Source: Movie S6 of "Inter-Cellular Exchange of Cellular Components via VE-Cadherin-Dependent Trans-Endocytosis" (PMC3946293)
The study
The authors tag VE-cadherin, the main adhesion protein of endothelial junctions, with fluorescent proteins and use live spinning disk confocal microscopy to follow where it goes in neighbouring cells, in culture and in zebrafish embryos.

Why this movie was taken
It is the in vivo part of the work. A plasmid for zebrafish VE-cadherin-EGFP (green, fli1 promoter, Tol2 system) was injected at the one-cell stage, so only some endothelial cells express it. The host line carries membrane-targeted mCherry (red) in all endothelial cells. The embryo, 30-80 h post fertilization, is anaesthetised with tricaine; heartbeat and circulation continued. The region is the connection between the dorsal longitudinal anastomotic vessel and an intersegmental vessel. Single panel, merged colours, shown as a 3D projection of a z-stack (1 µm steps, 60x objective); one frame per minute for 17 min, with a printed clock. No scale bar in the frames shown. The white arrow was added by the authors.

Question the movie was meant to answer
How does VE-cadherin-EGFP behave over time in endothelial cells of a living vessel?

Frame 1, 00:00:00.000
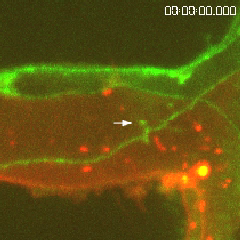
Endothelial cells line this trunk vessel as thin, flattened sheets, sealed edge to edge by VE-cadherin. The extracellular domains of VE-cadherin bind those on the neighbouring cell, while its tail couples through catenins to actin. From other work, this adhesion must hold against blood pressure and flow yet stay remodelable, because VE-cadherin is continually internalised and replaced and cells shift along one another as vessels fuse and form lumens. The movie asks how the tagged protein behaves over minutes in a perfused vessel. Expression is mosaic, so a labelled contact may carry EGFP from one partner or both.

At the start the anastomotic vessel has a broad, membrane-mCherry-marked wall, with the intersegmental vessel joining from the ventral side. VE-cadherin-EGFP is concentrated in thin, continuous lines crossing the wall, as expected of intact junctions between elongated cells, and is much stronger along the dorsal edge, probably from higher expression or contacts seen edge-on. At the arrow, the junction is not a simple line: VE-cadherin spreads sideways into a short branched patch, possibly overlapping membranes or a small lamellipodial protrusion. Membrane mCherry also marks scattered puncta, probably endocytic vesicles, and fine ventral protrusions resembling filopodia. One frame cannot show whether the patch is growing, retracting or stable.

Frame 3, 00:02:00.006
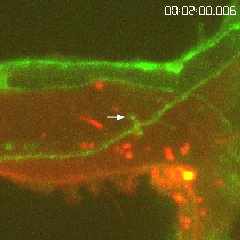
The endothelial cells hold their contacts in place while reshaping one spot along them. Allowing for the whole vessel drifting, the long VE-cadherin lines keep their course and continuity over two minutes, so adhesion persists under circulation. At the arrow, the sideways patch shortens, mainly on its ventral side, but its dorsal tip stays about as bright and remains joined to the line by a narrow neck. That neck fills in slightly, from about a quarter to half of the tip's signal. VE-cadherin there is therefore being rearranged rather than lost, probably as a small overlap of membranes changes shape, though tilt or projection could contribute.

VE-cadherin is not confined to lines even before this. A free punctum dorsal to the junction, farther toward the crossing of the two lines, is clear for the first minute and has faded by two, and a small spot lies just ventral to the line throughout.

Most membrane-mCherry puncta rearrange each minute, some appearing as streaks, which fits fast-moving vesicles in the endothelial cells; one beside the upper junction line stays. Most show little VE-cadherin-EGFP, so they give no direct evidence of junctional protein being internalised. The large bright body at the intersegmental connection stays put too.

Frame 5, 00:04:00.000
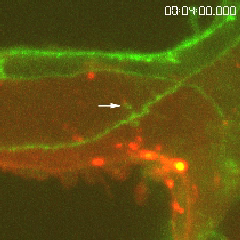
The endothelial cells keep reworking the contact at the arrow without opening it: the main VE-cadherin line stays continuous while its side branches change. At three minutes the neck joining the dorsal tip to the line is at its fullest, about 70% of the tip's signal, and the tip carries some membrane mCherry; the ventral spur is also more distinct. By four minutes the tip has dimmed and the neck has thinned to under half of the tip's signal, while the tip itself has not moved toward the junction. Local overlap of membranes that gains and loses adhesion, probably driven by actin protrusion, would explain this; a stalk starting to narrow would too, and tilt could add to it. The junction beside the patch also loses its kink and looks thicker, perhaps as VE-cadherin is gathered back.

A thin VE-cadherin strand also runs from the line to the small spot on its ventral side at three minutes and is barely visible at four, so a second fine process is already present.

On the dorsal edge, the compact VE-cadherin node opens into a short fork, so remodelling is not confined to the arrow. Many mCherry puncta still move, but the one beside the upper junction line has not left.

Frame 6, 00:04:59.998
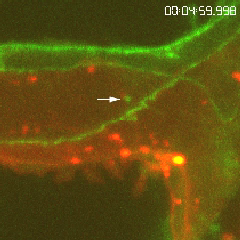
The endothelial cells now appear to release a small piece of VE-cadherin from the contact. Allowing for vessel drift, the dorsal tip at the arrow stays about where it was, but its link to the junction, already thinner a minute earlier, has fallen to about a seventh of the tip's signal, and the elongated tip has rounded into a compact VE-cadherin punctum beside faint membrane mCherry. A branch drawn back into the junction would have moved toward it, so this favours pinching-off over adhesion that simply fluctuates.

The punctum is probably an endocytic vesicle. It could carry one cell's own VE-cadherin, or, if still-bound cadherins were engulfed together, membrane pulled from the neighbour (trans-endocytosis). The merged view cannot tell these apart, and a thin tether may remain.

The main junction stays continuous, so adhesion survives the loss. The ventral spur has joined a broader VE-cadherin patch along the line, perhaps where membranes overlap; some of the junction's jaggedness may be motion.

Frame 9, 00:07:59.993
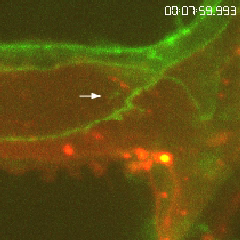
The endothelial cells keep the detached VE-cadherin close to the contact while the surrounding membranes begin to shift. Relative to the drifting vessel, the punctum stays nearly in place, and from six minutes no signal above background links it to the junction, which supports separation. It dims over three minutes, ending as a faint, elongated streak. The junction nearby keeps its signal, so bleaching does not explain this; trafficking, dispersal, quenching in an acidifying endosome or a change of focus could.

On the ventral side, the thin VE-cadherin strand seen earlier returns at six minutes and becomes clearer as the junction bends at its base. This is probably membrane drawn out by a local pull or overlapping protrusion. The junction remains continuous.

From six to eight minutes, diffuse VE-cadherin also brightens in the corner where the upper line meets the junction, next to the strip of vessel below the dorsal edge that is rich in EGFP and poor in membrane mCherry. That cell may be extending over its neighbour, or the vessel may be turning.

The mCherry-marked protrusion beside the intersegmental connection shortens by six minutes and is gone by seven, consistent with filopodial retraction. The mCherry punctum at the upper junction leaves toward the arrow after six minutes, so it had only paused.

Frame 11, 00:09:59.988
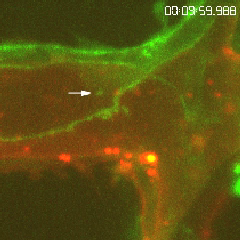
The endothelial cells bring a broad sheet of diffuse VE-cadherin beside the contact. Between eight and nine minutes it spreads from the corner between the upper line and the junction almost to the arrow, and it is still there at ten. Membrane mCherry does not rise with it through most of this area, as expected if the EGFP-rich, mCherry-poor dorsal cell now lies over or under its neighbour. In other zebrafish vessels, lamellipodia that grow from junctions carry diffuse VE-cadherin and let cells slide over each other while the old junction holds [PMC6119192]. The dorsal strip narrows at the same time and the vessel is drifting quickly, so rotation bringing that cell into overlap is equally possible.

The detached punctum lies at the sheet's edge, at a similar distance from the junction and with no visible link. It is faint at nine minutes, then compact and clearer at ten, so its earlier dimming was not irreversible and was probably tilt or focus.

The ventral branch, still attached at nine minutes, becomes a short hook with a dark gap at its base by ten; a dim tether cannot be excluded. Next to it the junction bends into a steep step and VE-cadherin thickens into a broad patch, perhaps membranes overlapping under uneven pull. An mCherry punctum sits at the step's dorsal corner and a second on its ventral side. The main junction remains continuous.

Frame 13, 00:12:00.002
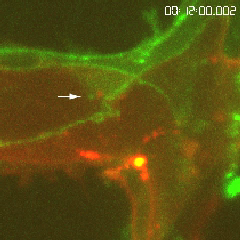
The endothelial cells keep the second VE-cadherin branch attached: the ventral hook I thought was coming free is connected again at eleven minutes, and by twelve it is a short, broad spur merging with the patch at the contact. The earlier gap was therefore probably a dim tether or a temporary dip in sampling, and there is no sign of a second release.

The diffuse VE-cadherin sheet dorsal to the junction persists and is strong again at twelve minutes, filling the corner between the upper line and the step. At the bend itself VE-cadherin looks spread out, with wider, fainter signal at both ends of a dimmer step. The membranes may be overlapping over a larger area as the cells shift along each other, though tilt would also broaden the line and bring the sheet into view. The junction shows no clear break.

The first punctum stays separate and dim at the edge of the sheet, supporting a lasting vesicle. A membrane-mCherry punctum now lies between it and the junction in both frames, probably the one from the step's dorsal corner, while the one on the ventral side remains there. The two signals stay side by side, so this does not show fusion or shared cargo.

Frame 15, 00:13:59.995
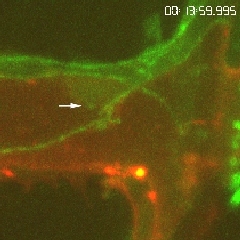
The endothelial cells settle the disturbed contact beneath the diffuse VE-cadherin sheet, which stays beside it for both minutes. The first punctum cannot be told from the sheet at thirteen minutes, then is faint but visible at fourteen, at a similar distance from the junction and again without a visible link. It is probably the same slow vesicle, hidden partly because the sheet has raised the signal around it. The mCherry punctum next to it at twelve minutes is gone a minute later and the VE-cadherin punctum is back at fourteen, so they were probably separate compartments passing each other.

At the bend, VE-cadherin stays in a broad patch, but the dim step fills in to a clearer link by fourteen minutes. The ventral spur persists as a thin attached finger, still without release, consistent with overlapping membranes under local pull.

Membrane mCherry still lines the ventral side of the step; this is the second punctum or patch there, not the one that lay beside the vesicle. Two mCherry puncta near the intersegmental connection hold still from thirteen to fourteen minutes while others move on.

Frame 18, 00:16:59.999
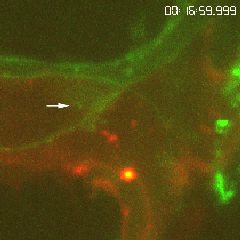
The endothelial cells keep the released VE-cadherin beside their contact to the end, with no visible sign of its return to the junction. At the arrow, the punctum is clear at fifteen minutes, not distinguishable at sixteen and faintly visible at seventeen, still at a similar distance from the line. If it is the same vesicle throughout, it has lasted about twelve minutes; whether it holds one cell's VE-cadherin or also the neighbour's stays unresolved. It now lies at or within the border of the diffuse VE-cadherin sheet, so it could sit in either of two overlapping cells.

At the bend, VE-cadherin becomes a broad, smoother band. The ventral spur is still attached and clear at fifteen and sixteen minutes, and a faint remnant can be seen at seventeen, so there is no release. Junctions throughout the vessel and the sheet blur and dim together, so focus drift, perhaps with bleaching, explains this better than loss of adhesion or real smoothing.

One of the two still mCherry puncta has vanished by fifteen minutes and the other appears to shift away later, so they had only paused. Another appears ventral to the bend and lingers there, changing shape, with little or no VE-cadherin.

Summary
Endothelial cells hold this vessel wall together through VE-cadherin bound across cell borders, yet can rework a contact locally while the long junction stays continuous. From 0 to 3 min a short VE-cadherin branch at the arrow stays joined to the junction, its neck growing fuller; at 4 min the neck thins, at 5 min it is nearly gone and the tip has become a compact punctum, and from 6 min no link is detectable. A punctum then stays beside the contact until 17 min, undetectable at 13 and 16 min, and is probably one slow vesicle. A second, thin branch on the ventral side is visible at 3 min, almost vanishes, and returns from 6 min. By 8 min the junction bends at its base and by 12 min VE-cadherin forms a broad, stepped patch; that branch is never clearly released. From 6 min, and abruptly between 8 and 9 min, a sheet of diffuse VE-cadherin comes to lie between the upper line and the arrow and remains to the end. By 17 min all junctions look blurred and dim, so focus drift, perhaps with bleaching, limits the ending. Membrane-mCherry puncta mostly move much faster, usually without detectable VE-cadherin.

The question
The movie answers the question partly. VE-cadherin-EGFP in a living vessel mostly stays in continuous junction lines, but it also enters branches and a diffuse sheet and, in one case, apparently leaves the contact as a punctum. The frames at 0 to 4 min show the branch before and during thinning, 5 and 6 min show the separation, and 8 to 17 min mostly show the punctum apart. This fits endocytosis. It does not show whether the vesicle entered the expressing cell or its neighbour. A strip under the dorsal edge, rich in EGFP and poor in mCherry, marks one strong expresser, but whether it supplied this junction is unclear, and the later sheet overlaps the punctum's site. Trans-endocytosis is therefore possible but undemonstrated. The separation is seen once, at one frame a minute, and a dim tether cannot be excluded.

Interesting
1. The junction bends and broadens where the ventral branch forms (6–12 min), close to the earlier release site. This could mark local actomyosin pull that draws out VE-cadherin. I am moderately sure of the shape change, but not of its cause. Imaging actin alongside VE-cadherin, with brief myosin inhibition or laser cutting, would test it.

2. The diffuse VE-cadherin sheet roughly doubles its signal near the arrow between 8 and 9 min, mostly without more mCherry. It could be the EGFP-rich dorsal cell sliding over its neighbour. In other zebrafish vessels, junction-based lamellipodia carry diffuse VE-cadherin and recur about every 6 min [PMC6119192]; this one lasts at least 8 min. I am sure of the change, but the dorsal strip narrows to about half as the vessel drifts, so rotation could produce the same view. The unprojected z-stacks would separate the two.

3. The bright body at the intersegmental connection lasts all 17 min. It might be a lysosomal store of membrane and VE-cadherin, but it saturates both signals at its centre, so bleed-through or autofluorescence are equally plausible. Uninjected siblings and a lysosome marker would distinguish these.

